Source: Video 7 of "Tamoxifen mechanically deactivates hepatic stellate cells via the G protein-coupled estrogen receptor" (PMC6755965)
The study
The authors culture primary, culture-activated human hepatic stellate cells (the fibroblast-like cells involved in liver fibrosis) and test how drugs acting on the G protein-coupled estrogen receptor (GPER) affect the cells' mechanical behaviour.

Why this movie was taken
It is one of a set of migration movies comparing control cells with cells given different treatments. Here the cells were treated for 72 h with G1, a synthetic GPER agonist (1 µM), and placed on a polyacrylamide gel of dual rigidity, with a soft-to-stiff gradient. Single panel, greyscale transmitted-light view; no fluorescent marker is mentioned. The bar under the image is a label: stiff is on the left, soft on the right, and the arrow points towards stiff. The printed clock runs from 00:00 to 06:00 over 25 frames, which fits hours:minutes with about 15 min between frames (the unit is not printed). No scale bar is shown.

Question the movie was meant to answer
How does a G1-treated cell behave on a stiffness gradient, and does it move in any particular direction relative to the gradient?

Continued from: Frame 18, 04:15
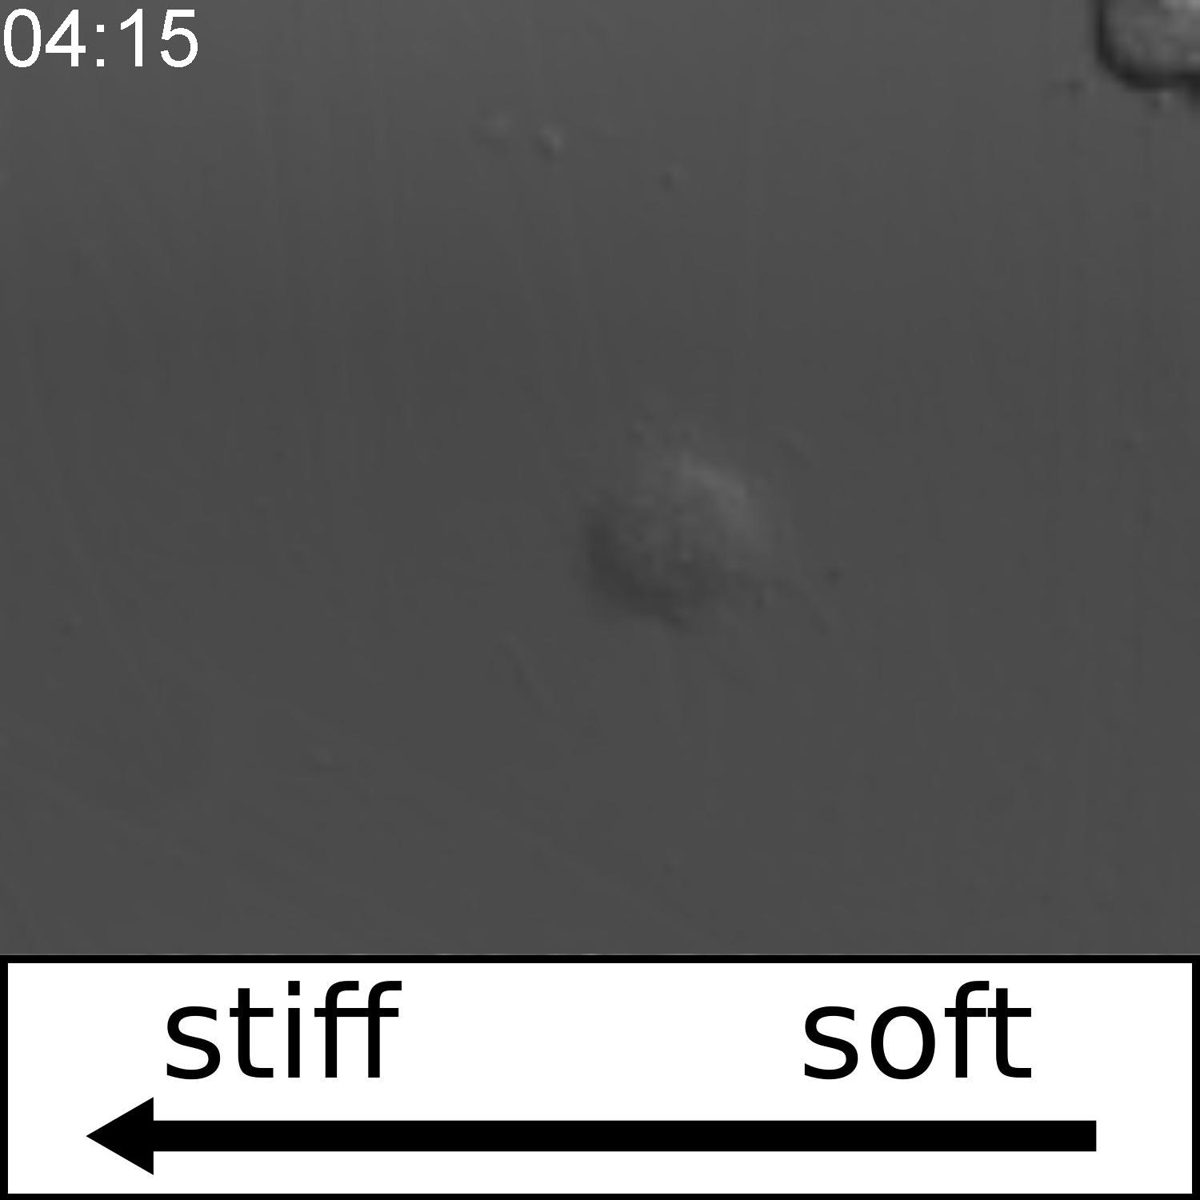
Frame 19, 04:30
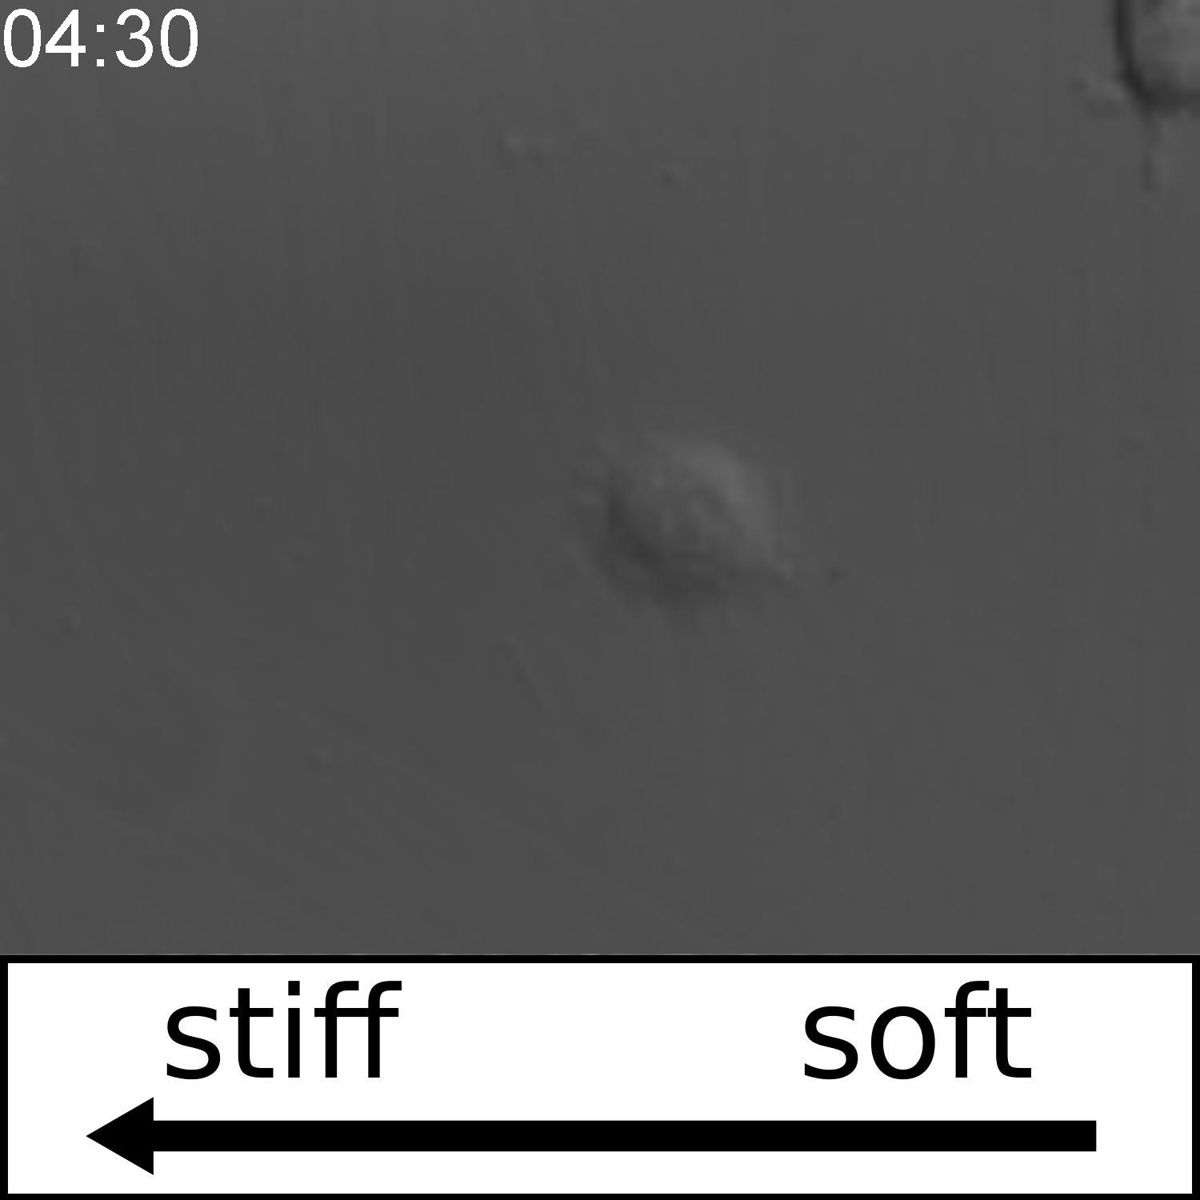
The G1-treated cell has re-formed a corner on its soft-facing side, so the ground given up at 04:00 is being reoccupied. The faint, ragged margin there has become a short taper continuous with the body, ending just short of the steady gel mark. The protrusion has probably filled in and anchored, with actomyosin tension drawing the edge to a point. The thick part of the body has meanwhile pulled in slightly from the stiff-facing side and from one margin facing across the gradient, leaving a faint rim and small knobs on the stiff side. These suggest that a thin lamella or retraction fibres still hold there. The net shift is therefore equally toward soft and across the gradient, less than a tenth of the cell's width but well beyond any drift of the gel marks, and it is not durotaxis.

A ring inside the cell, probably the nucleus, is visible again, consistent with a thin body, although focus may contribute.

The neighbour has sent a thin process across the gradient and small knobs toward stiff, so it is attached and probing too, while the edge of its body has drawn back slightly toward soft.

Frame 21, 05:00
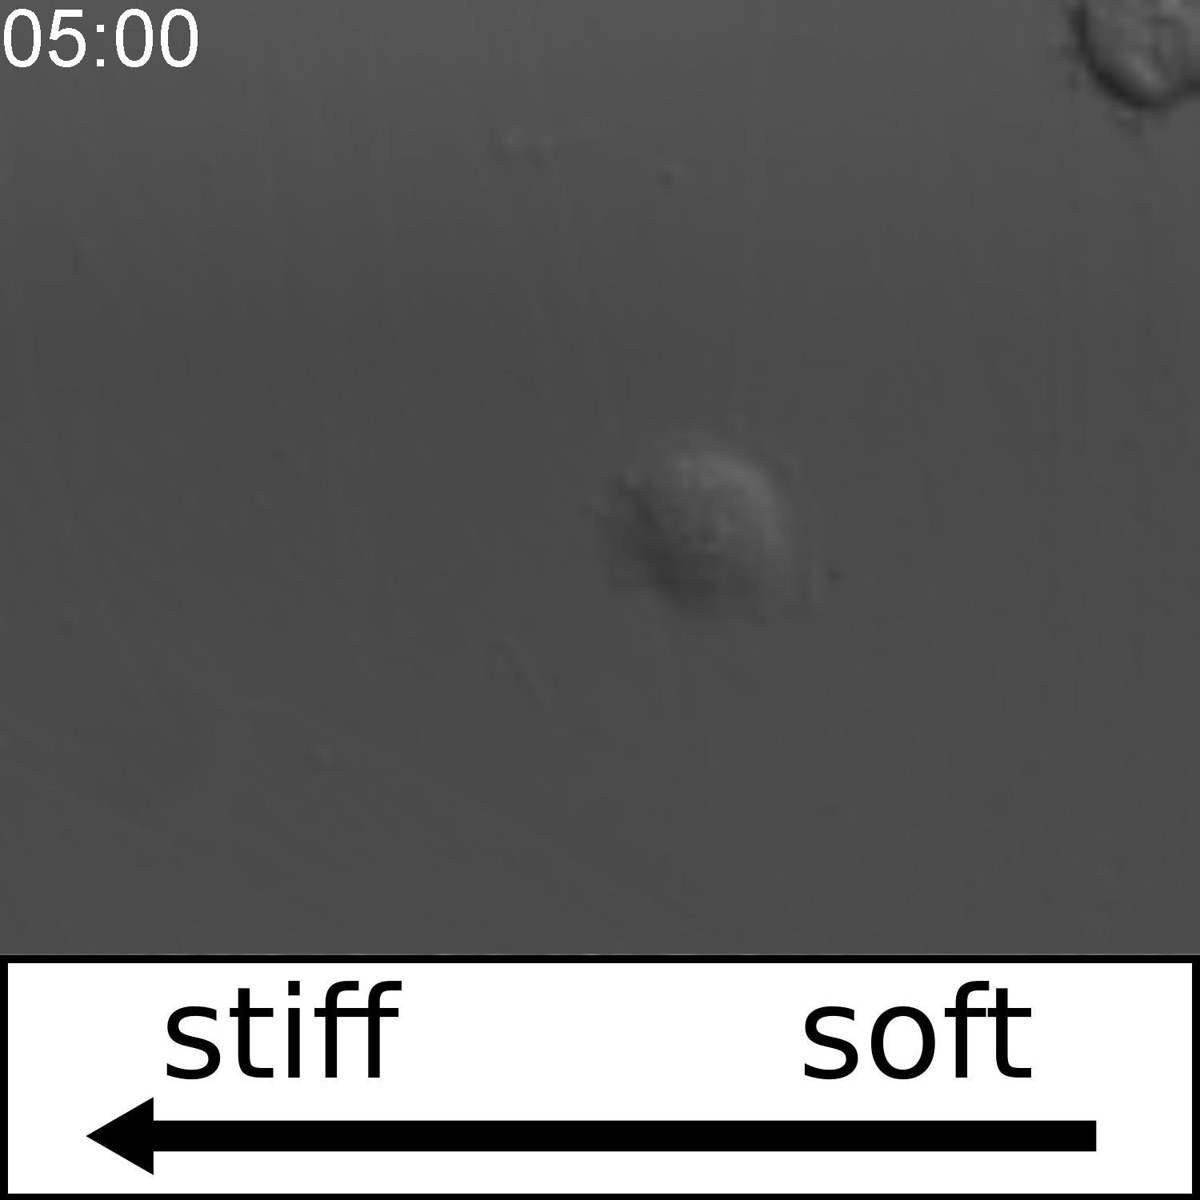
The G1-treated cell has lost its soft-facing corner again and rounded up, so the reoccupied ground did not become a stable new end. By 04:45 it had relaxed into a ragged outline, with a stubby projection and faint folds on its two margins facing across the gradient. By 05:00 these were mostly gone and the thick body was compact and nearly round. A faint process or fold remains beside the steady gel mark and a fringe on the stiff-facing side, so some adhesions or retraction fibres probably still hold there while actomyosin tension around the cortex gathers the body in.

The body has drifted about a tenth of its diameter toward soft, mainly because its stiff-facing edge withdrew. That is still shape cycling, not durotaxis.

The neighbour has lost its thin process and rounded, but its stiff-facing edge has moved toward stiffness by almost a quarter of the central cell's width since 04:30, more than regaining what it gave up. Gel marks beside it are back in place at 05:00, so this advance is real, whereas its near-disappearance at 04:45 came with a shift of those marks.

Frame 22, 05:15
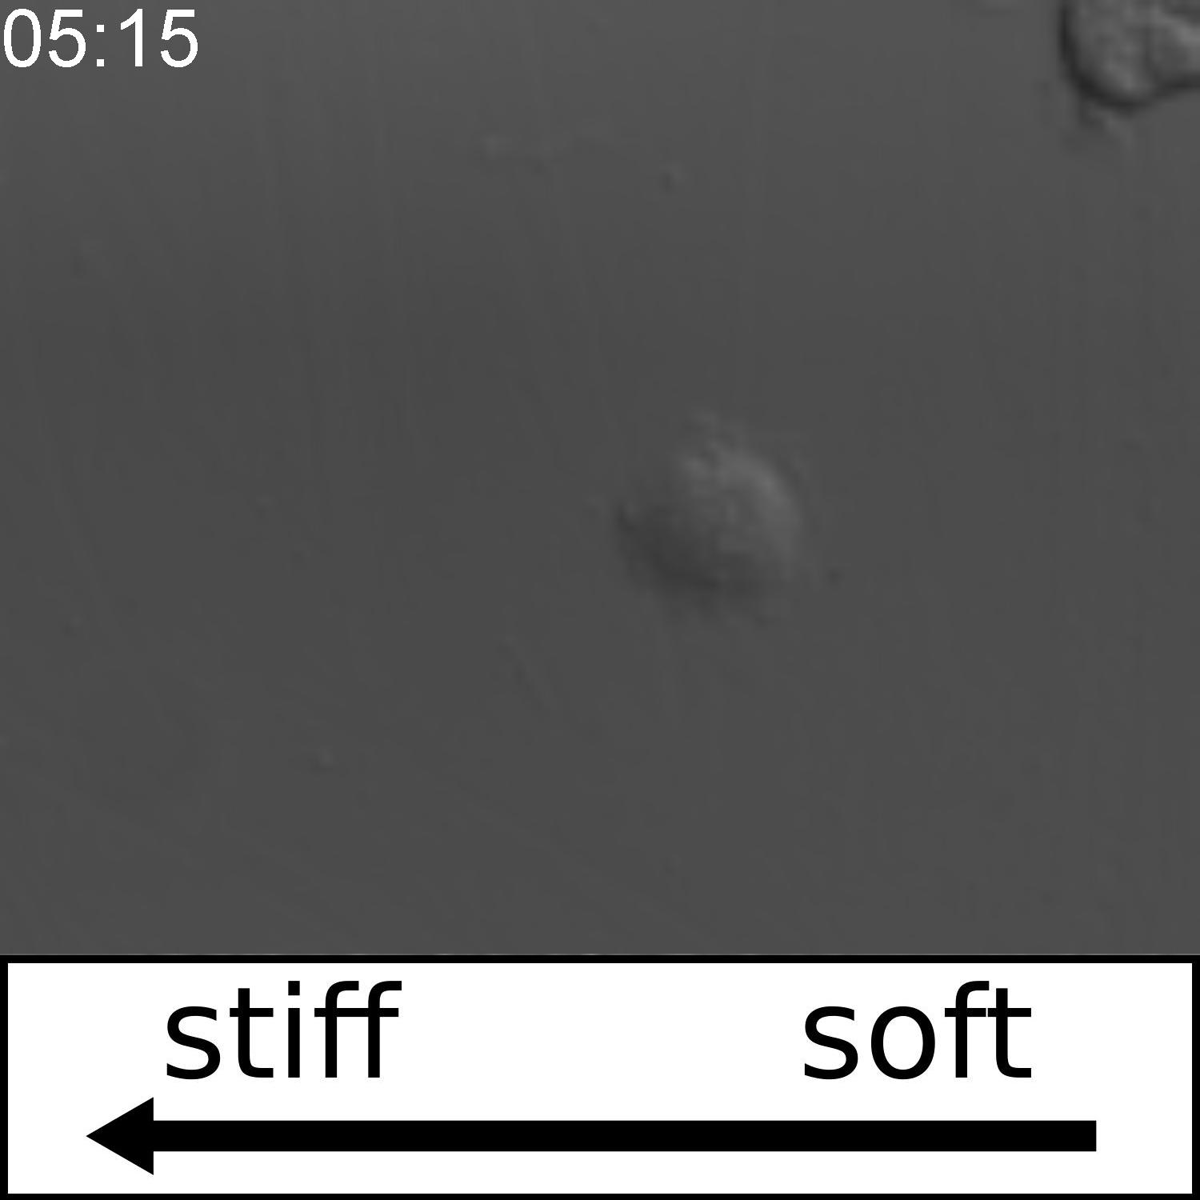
The G1-treated cell is probing across the gradient again while its thick body eases slightly farther toward soft. A cluster of small knobs and folds has appeared on the margin across the gradient that lies on the neighbour's side. These are probably actin-driven ruffles, though blebs pushed out by cortical tension in the rounded cell would look similar.

The soft-facing edge has gained less than a tenth of the cell's width toward the steady gel mark, and the faint process beside that mark is no longer distinct, so the body may have filled in over it or the process may have retracted. The fringe on the stiff-facing side has thinned to one small point, suggesting that most remaining attachments or retraction fibres there have let go. This extends the previous soft-ward drift, but the step is too small to call migration, and it runs opposite to durotaxis.

The neighbour has broadened toward stiff and put out a small process, still without contact.

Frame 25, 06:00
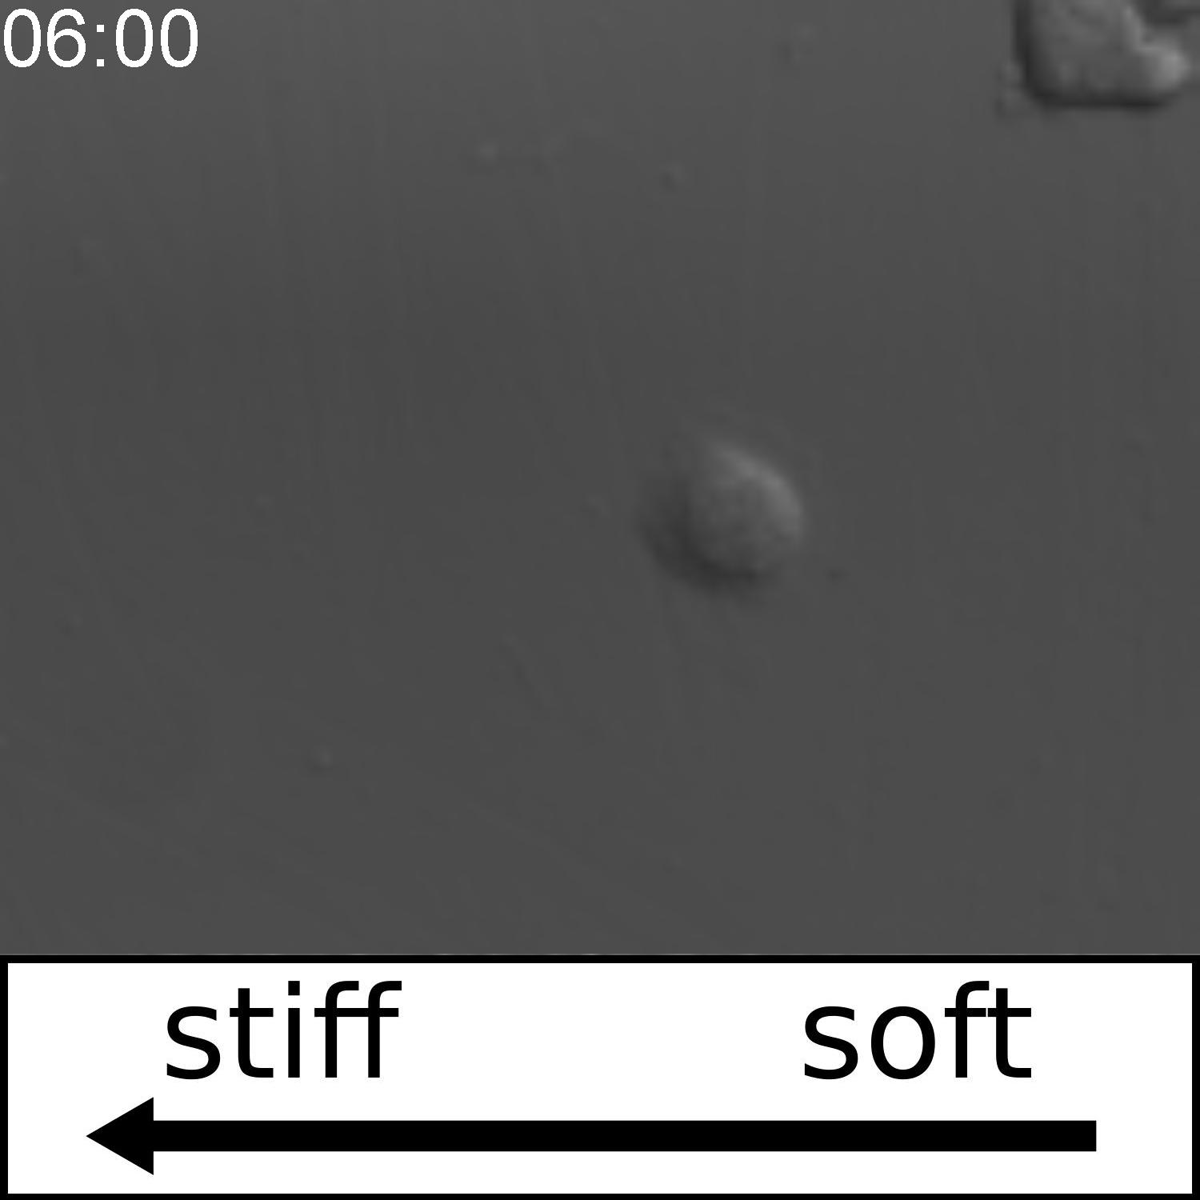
The G1-treated cell ends the movie by drawing itself in, not by travelling. Its ruffles or blebs on the neighbour's side had largely gone by 05:30, when ragged processes still lined the stiff-facing side. By 05:45 that edge had withdrawn about a seventh of the cell's width, and a few small processes remained on the opposite margin across the gradient. By 06:00 these too had gone, leaving a smaller, smoother, more domed body. Adhesions probably released while cortical actomyosin gathered the cell in. The soft-facing edge barely moved against the steady gel mark, so the soft-ward shift of its centre comes from one-sided retraction.

The neighbour has kept extending its edge toward stiffness, by over half the central cell's width since 04:30, and now has straight margins between sharp corners, so it can probably still sustain tension. A lower corner on its soft side came into view by 05:45, which hints that its body is moving and not only widening, but most of its rear is cut off, so migration is not proven.

Over six hours, the central cell probed and cycled shape without sustained durotaxis. This fits weakened traction after G1, but this movie alone cannot show that G1 caused it.

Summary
A stellate cell follows stiffness by pushing out actin-rich protrusions, anchoring them through integrins and pulling with actomyosin. In pancreatic stellate cells, blocking focal adhesion kinase or myosin II nearly abolishes durotaxis [PMC5451433]. Here, the G1-treated cell carried out parts of this cycle without linking them into sustained travel. At 00:00 it was domed, with most protrusions toward stiffness. By 01:15–01:30 it had flattened and widened over that ground, probably by filling in between protrusions. From 02:00 it also probed toward soft. By 02:30 it had a soft-facing corner and a straight margin, suggesting tension between adhesions, but both were lost by 03:15. Brief contraction withdrew the soft-facing edge at 04:00, and a corner re-formed there by 04:30. The cell rounded by 05:00, and by 05:45 its stiff-facing edge had retracted. At 06:00 it was compact and smooth, its centre slightly nearer the soft side than at the start.

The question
The movie answers partly. It shows clearly that this cell did not durotax over six hours. It probed toward stiffness early (00:00–01:15), but the ground gained there was not kept. Compared with a steady gel mark on its soft side, the body ended displaced toward soft by less than half its starting diameter (00:00 versus 06:00). That shift combined soft-side spreading (by 02:30) with late stiff-side retraction (04:30–05:45), so it is not convincing migration toward soft either. In the companion untreated 72 h movie, a cell that also began round had long arms by 00:45 and moved about three starting diameters toward stiffness by 06:00. Two tamoxifen-treated cells in another companion movie stayed rounded in place. The contrast fits a GPER effect, but with one or two cells per movie and no force or local stiffness measured, it cannot show that G1 caused it.

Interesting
First, the cell's protrusions favoured stiffness early, yet its body did not follow. Stiffness sensing may persist while traction or adhesion maturation fails, though chance bias is possible. Confidence is low to moderate. Tracking protrusion angles in many control and G1-treated cells, with traction microscopy and labelled paxillin, would test it.

Second, straight margins and corners formed and slackened, sometimes within about 15 min (04:00–04:15). Tension may be generated but poorly held. In fibroblasts, G1 thins stress fibres and slows focal adhesion turnover through RhoA [PMC7649801], so faster adhesion turnover is not the obvious explanation. I am fairly sure of the shape cycling, but unsure of its cause. Imaging myosin light chain, paxillin and actin faster, with GPER blocked or RhoA activated, could separate poor contractility from adhesion failure.

Third, the soft-side neighbour pushed its edge toward stiffness by over half the central cell's width (04:30–06:00) and ended broad, with straight margins and sharp corners, while the central cell rounded. Cells in one dish may differ in G1 response, activation, local stiffness or time since attachment. The contrast is clear, but it rests on two cells, one partly out of view, so the neighbour's advance may be spreading. Single-cell GPER and αSMA staining after tracking, with local stiffness mapping, would test this.

